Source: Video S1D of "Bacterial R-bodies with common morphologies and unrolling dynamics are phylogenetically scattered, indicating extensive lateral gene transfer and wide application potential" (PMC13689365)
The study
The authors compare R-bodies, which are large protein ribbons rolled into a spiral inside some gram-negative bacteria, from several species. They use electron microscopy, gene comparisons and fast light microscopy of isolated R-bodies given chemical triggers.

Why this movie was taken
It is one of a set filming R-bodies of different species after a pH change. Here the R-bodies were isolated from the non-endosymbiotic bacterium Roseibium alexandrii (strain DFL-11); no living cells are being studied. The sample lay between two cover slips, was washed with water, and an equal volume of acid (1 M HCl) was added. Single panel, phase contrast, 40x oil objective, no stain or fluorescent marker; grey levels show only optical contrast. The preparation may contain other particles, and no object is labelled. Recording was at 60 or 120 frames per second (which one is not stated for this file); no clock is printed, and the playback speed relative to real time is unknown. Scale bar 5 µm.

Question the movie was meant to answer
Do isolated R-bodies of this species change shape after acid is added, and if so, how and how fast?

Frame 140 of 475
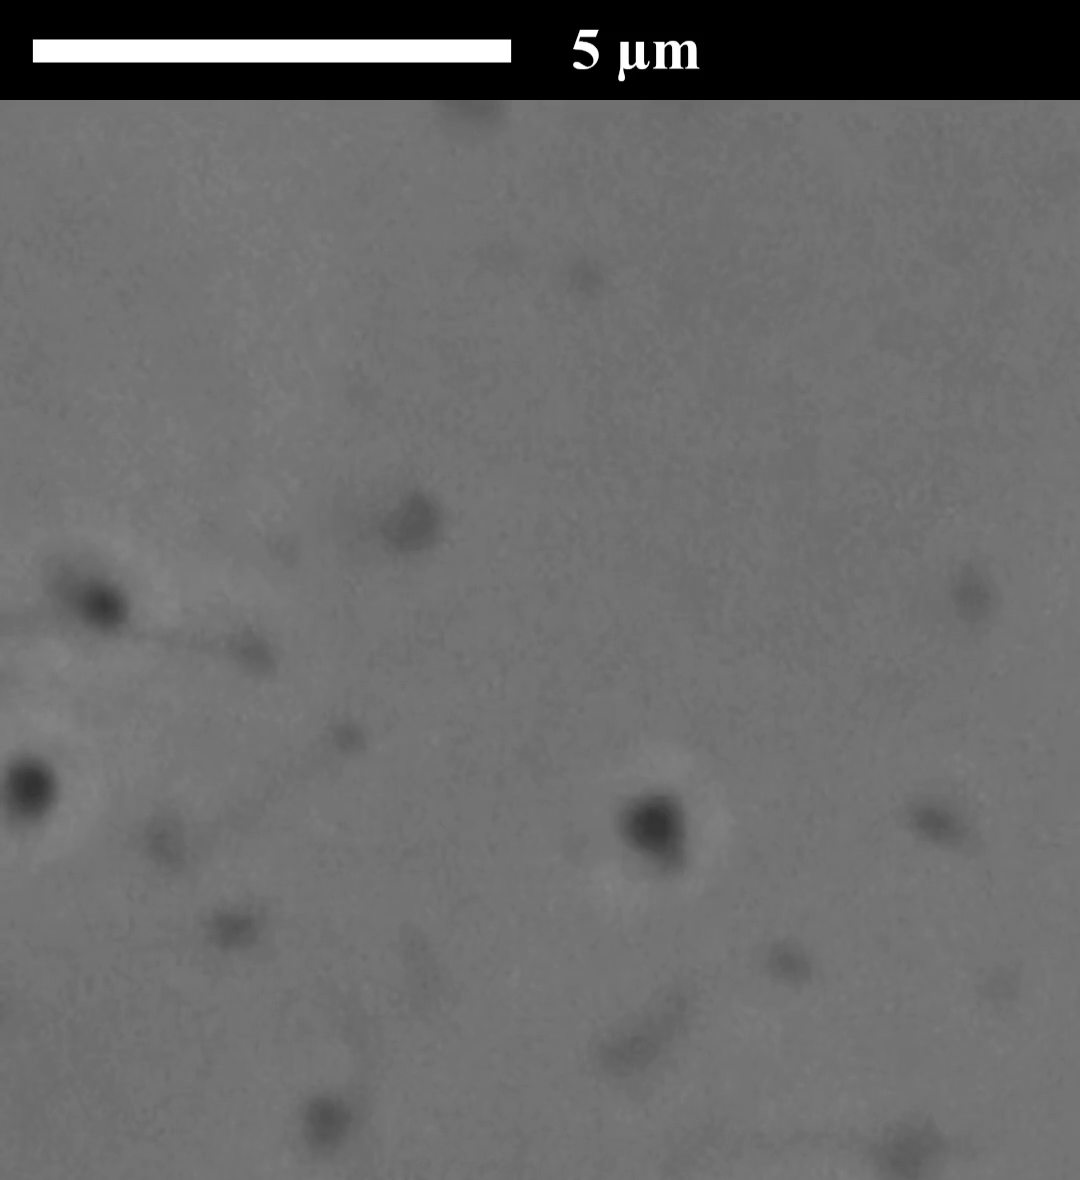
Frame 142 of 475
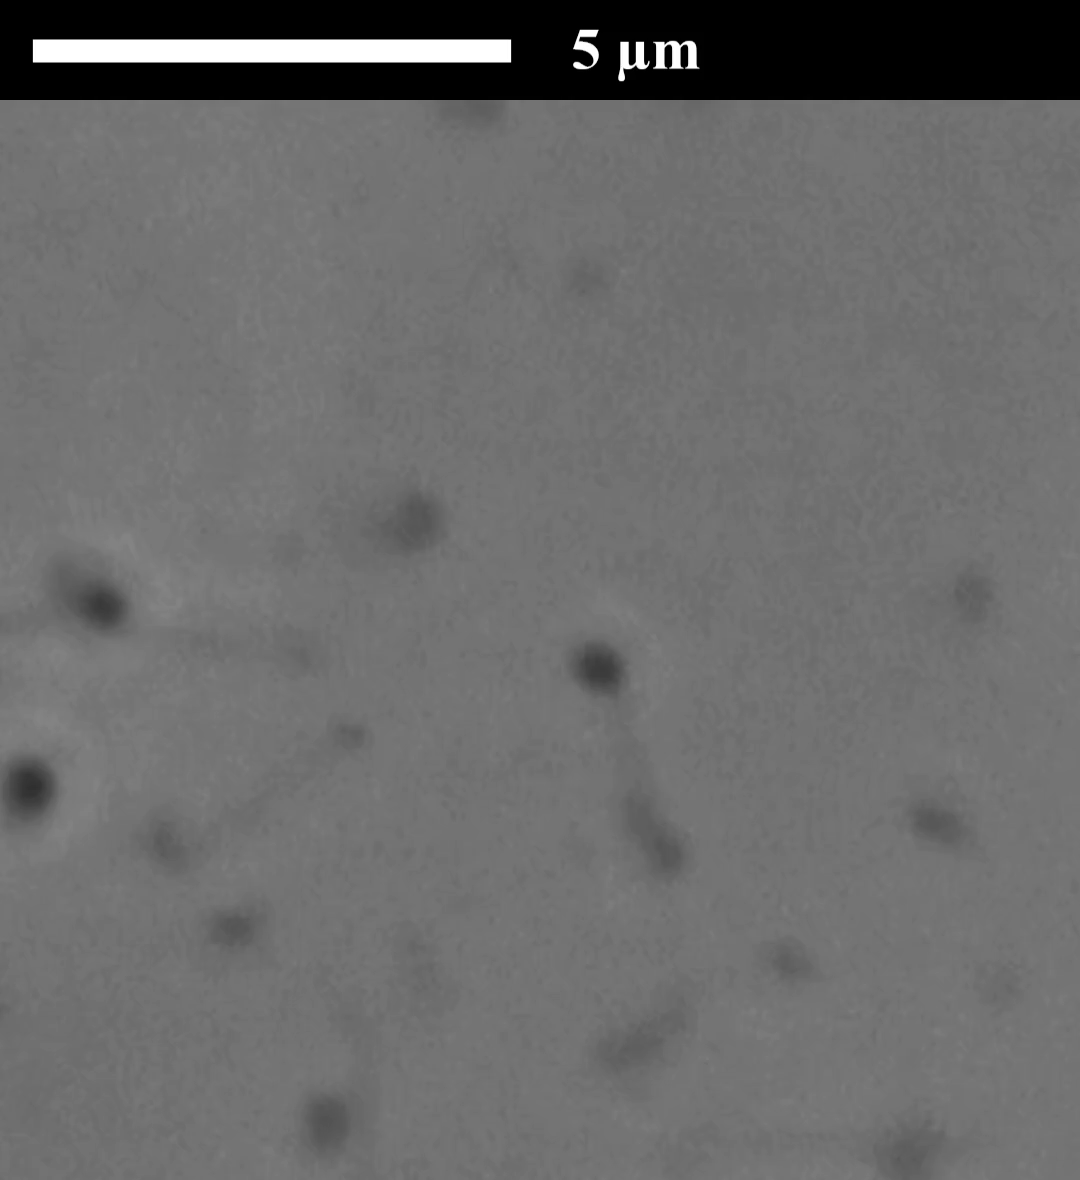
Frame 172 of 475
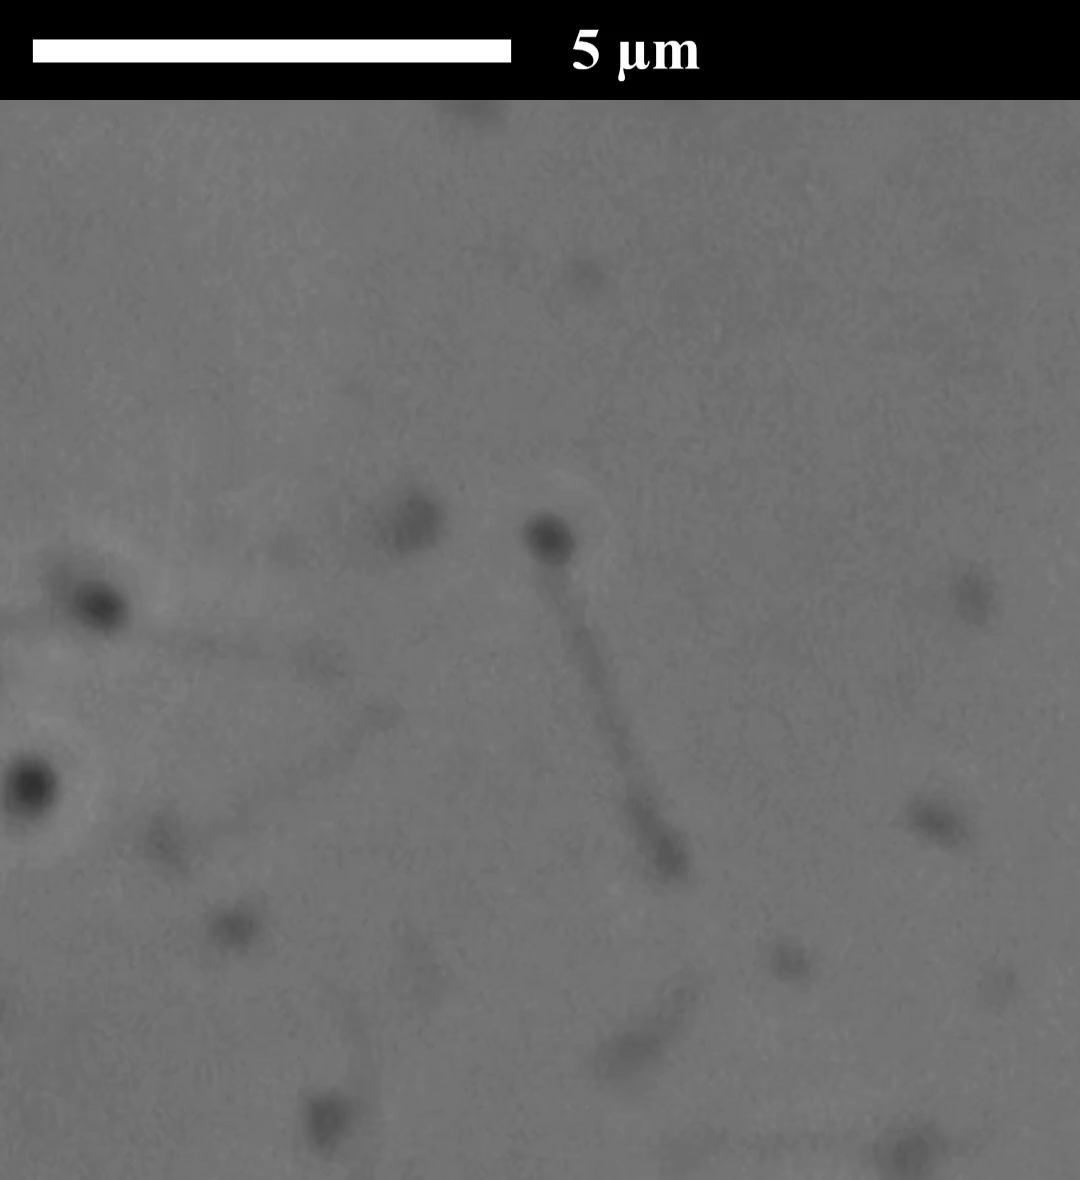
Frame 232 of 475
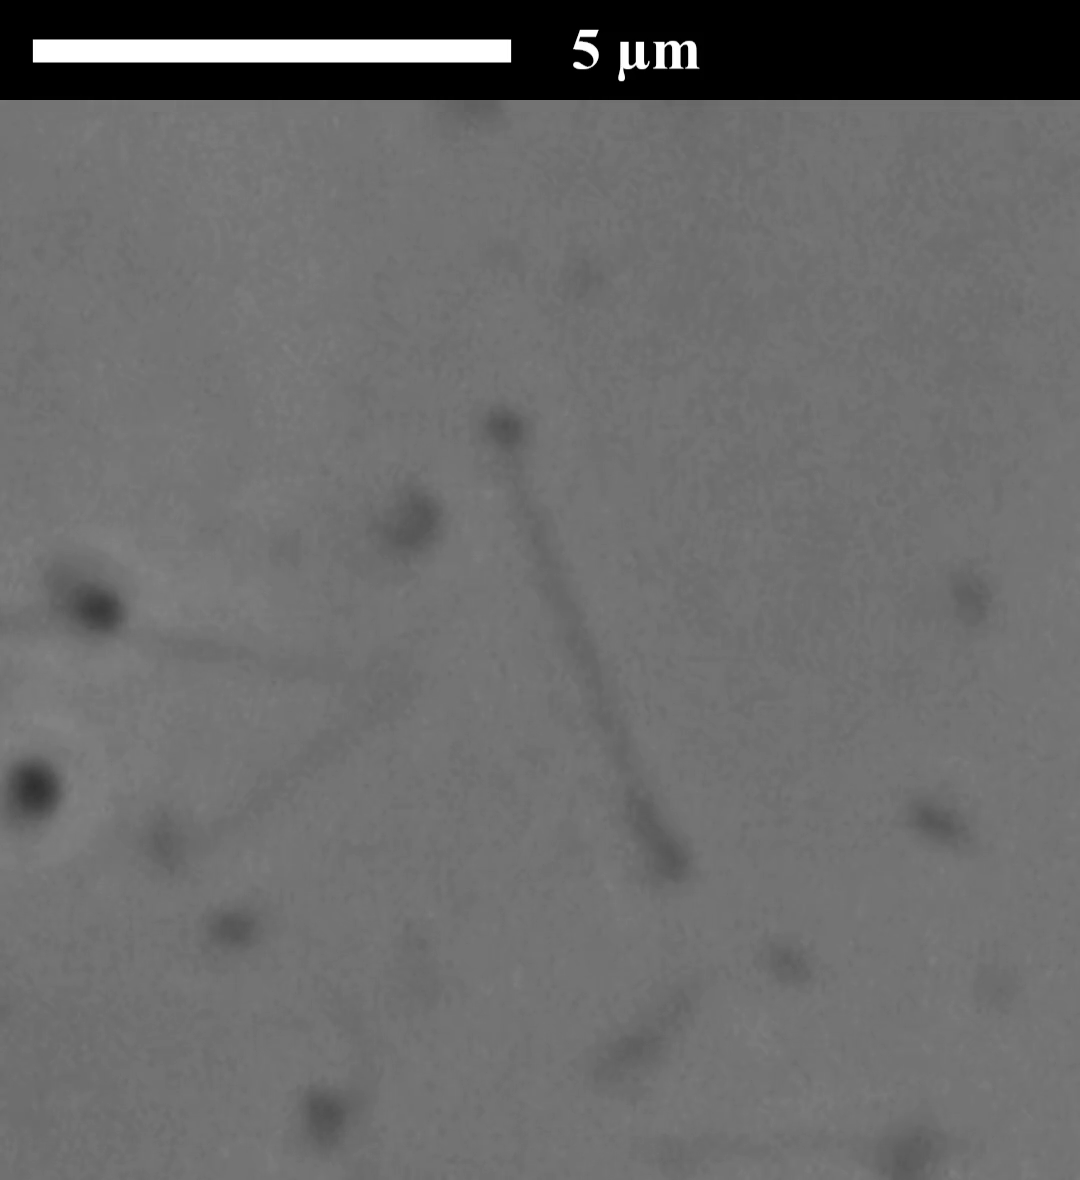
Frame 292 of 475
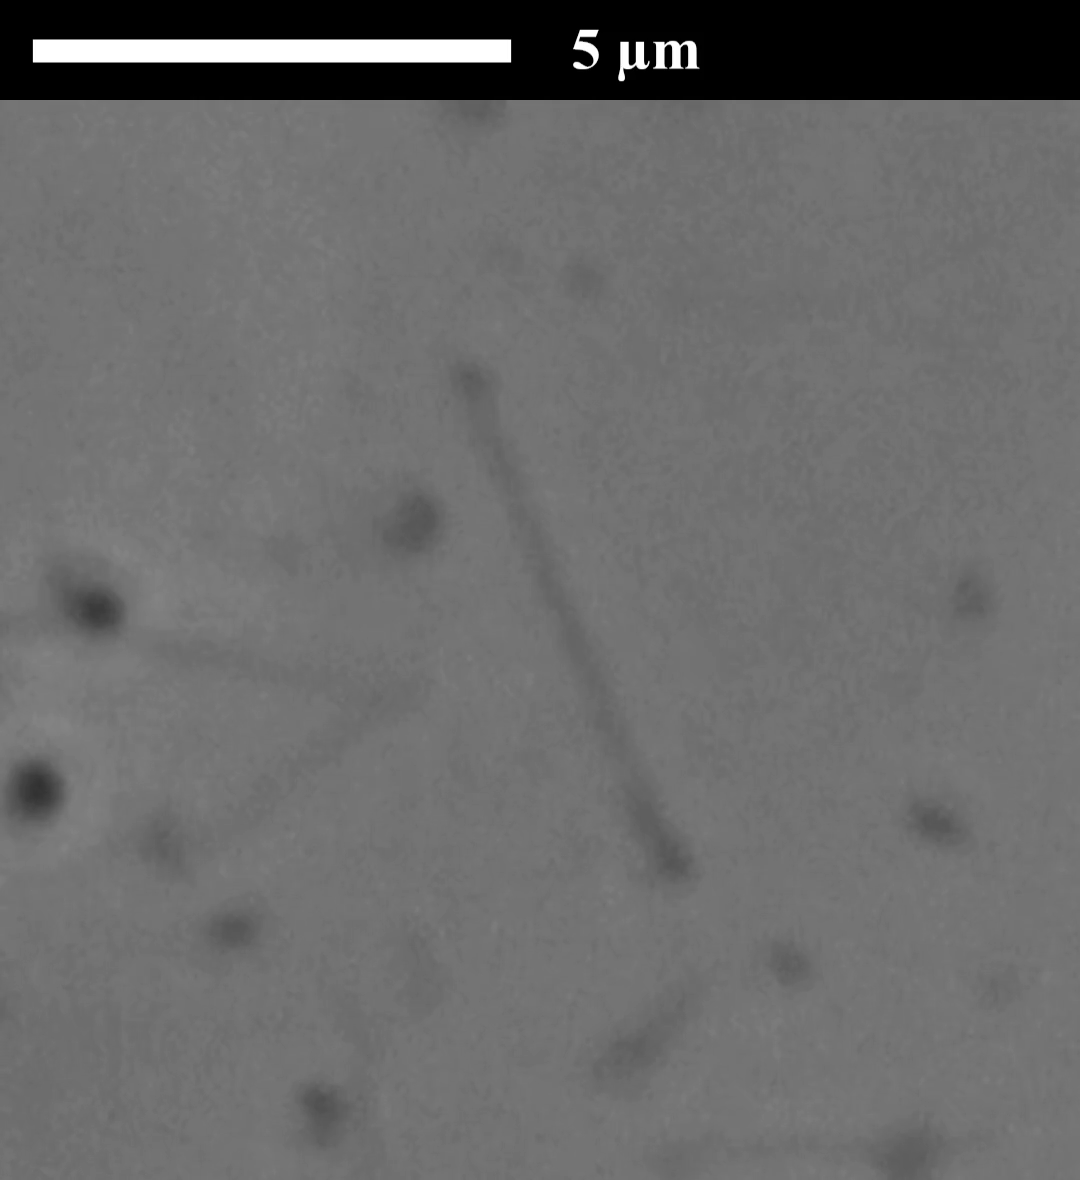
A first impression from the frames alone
The coiled reserve seems to travel at the advancing tip and is used up there, in three separate R-bodies. Seen: in the central body the dense head moves away from a foot that keeps its place and density. The head pales at the large bursts and is gone when growth stops. The slow unroller (about 61-172) and the left-hand thread (109-190) also carry a knob at the moving tip that fades as they lengthen. Inference: ribbon is paid out from a coil carried forward, so the laid-down tube stays still while the coil moves, and polarity is one-ended. If the same holds in a cell, the coil rather than a bare sharp end would lead. A tip tilting out of focus, or an end stuck to glass by chance, is the main alternative.

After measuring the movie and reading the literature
Coil rides the moving tip as R-body unrolls
In two of three R-bodies that could be followed, one end stayed put while a dark knob, probably the still-coiled ribbon, moved away and faded as the tube behind it grew, which fits the inside-out telescoping the authors already report; which end moves differs between movies.

R-bodies are protein ribbons wound into a small cylinder that springs into a long tube. The question was where the wound ribbon sits while Roseibium alexandrii R-bodies open in acid. Two decisive tests, refocusing on a paled tip and labelling a ribbon end, cannot be done on this film, and one that could be done, matching head loss to tube gain, holds only in part.

A fixed foot with a knob at the moving tip that fades overall is seen in two of three bodies. In the central body the head steps from 2.2 to about 6 µm from a foot that keeps its place and density. The tube behind it does not thin while the body lengthens from 3.9 to 6.1 µm; even stretching would have cost it about a third. The measure can see such a change: a retracting thread in Video S1C more than doubles its darkness per length. Head darkness up to frame 218 extrapolates to the observed final length, and neighbours stay in focus. But head excess is flat between frames 206 and 283, total darkness wanders by up to 30%, and the head darkens by a fifth without growth, so tilt or video coding contributes.

The slow unroller repeats the pattern, although its far part darkens after growth stops. The left thread has a tip knob, but its fixed end is hidden and its knob darkens first. Some jumps coincide between bodies, so the three are not wholly independent.

That the coil leads as a rule is not supported. In Caedimonas varicaedens, the alkali movie shows a coil thrown about 2.7 µm and then fading, but in the acid movie coil and thin end first part, and in the last burst the coil end stays while the thin end sweeps away. Two of five other movies show one-ended storage; three cannot resolve it. Which end is held probably decides which end travels; that is inference. A protrusion at the future foot before the central jump suggests that the inner end came out first.

The source paper already reports telescopic inside-unrolling for this species and describes a partly unrolled example, but plots endpoint distance only. Its figure images could not be opened. A review lists inside and outside unrolling as known modes.

Verdict: a real, measurable instance of known one-ended telescoping. What is left as new is small: in one body clearly, and a second in part, tube is laid down at near-final density from a shrinking, travelling knob.

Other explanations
1. Tip tilts out of focus (about 10% as the whole cause; likely a contributor). For: head darkens about 20% at fixed length; no refocusing was done, so it cannot be excluded directly. Against: no broadening, steady neighbours and foot, early fading extrapolates to the final length.
2. Even stretching of the whole coil (about 3%). Against: no thinning in the central body, with a working positive control.
3. Unrolling from the outside, the coil rolling off a stuck outer end (about 20%). Light microscopy cannot separate it from i-u; the authors' electron microscopy favours i-u.
4. The coil leads by rule (about 15%). Against: S1A. For: 2 of 2 clear Ro. alexandrii bodies and S1B.
5. Separate bead at the tip (about 3%). Against: it fades to tube level.
6. Shared flow pulse or lost frames cause the steps (plausible for frames 102 and 141-142). It would explain the timing of jumps, not the fading knob.

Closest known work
Nearest: PMC13689365 (opened), same species and movie; reports inside-unrolling, which implies a residual coil; left over is the density and end-motion measurement. PMC3583457 (opened, passages): cites outside and inside telescopic unrolling as established, other species, no dynamics. PMC8322103 (opened, passages): SEM of one partially extended P. aeruginosa R-body, static. Pond et al. 1989 (Type 51 unrolls from inside) known only through these, not opened. PMC13430693, PMC5527310: abstracts only, genetics and expression.

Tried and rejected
Needed tests that cannot be run here: refocusing on a paled head, labelling one ribbon end, and free Ro. alexandrii R-bodies. Run: field focus drift rejected; even stretching rejected in the central body with a positive control; strict head-loss = tube-gain came out against at frames 206-283; independence of the three bodies' jumps came out against; left thread as a full third case downgraded; coil always leading rejected on S1A. Peak tracking fails once the head equals tube level (central after about 320, slow after about 155); those rows were not used.

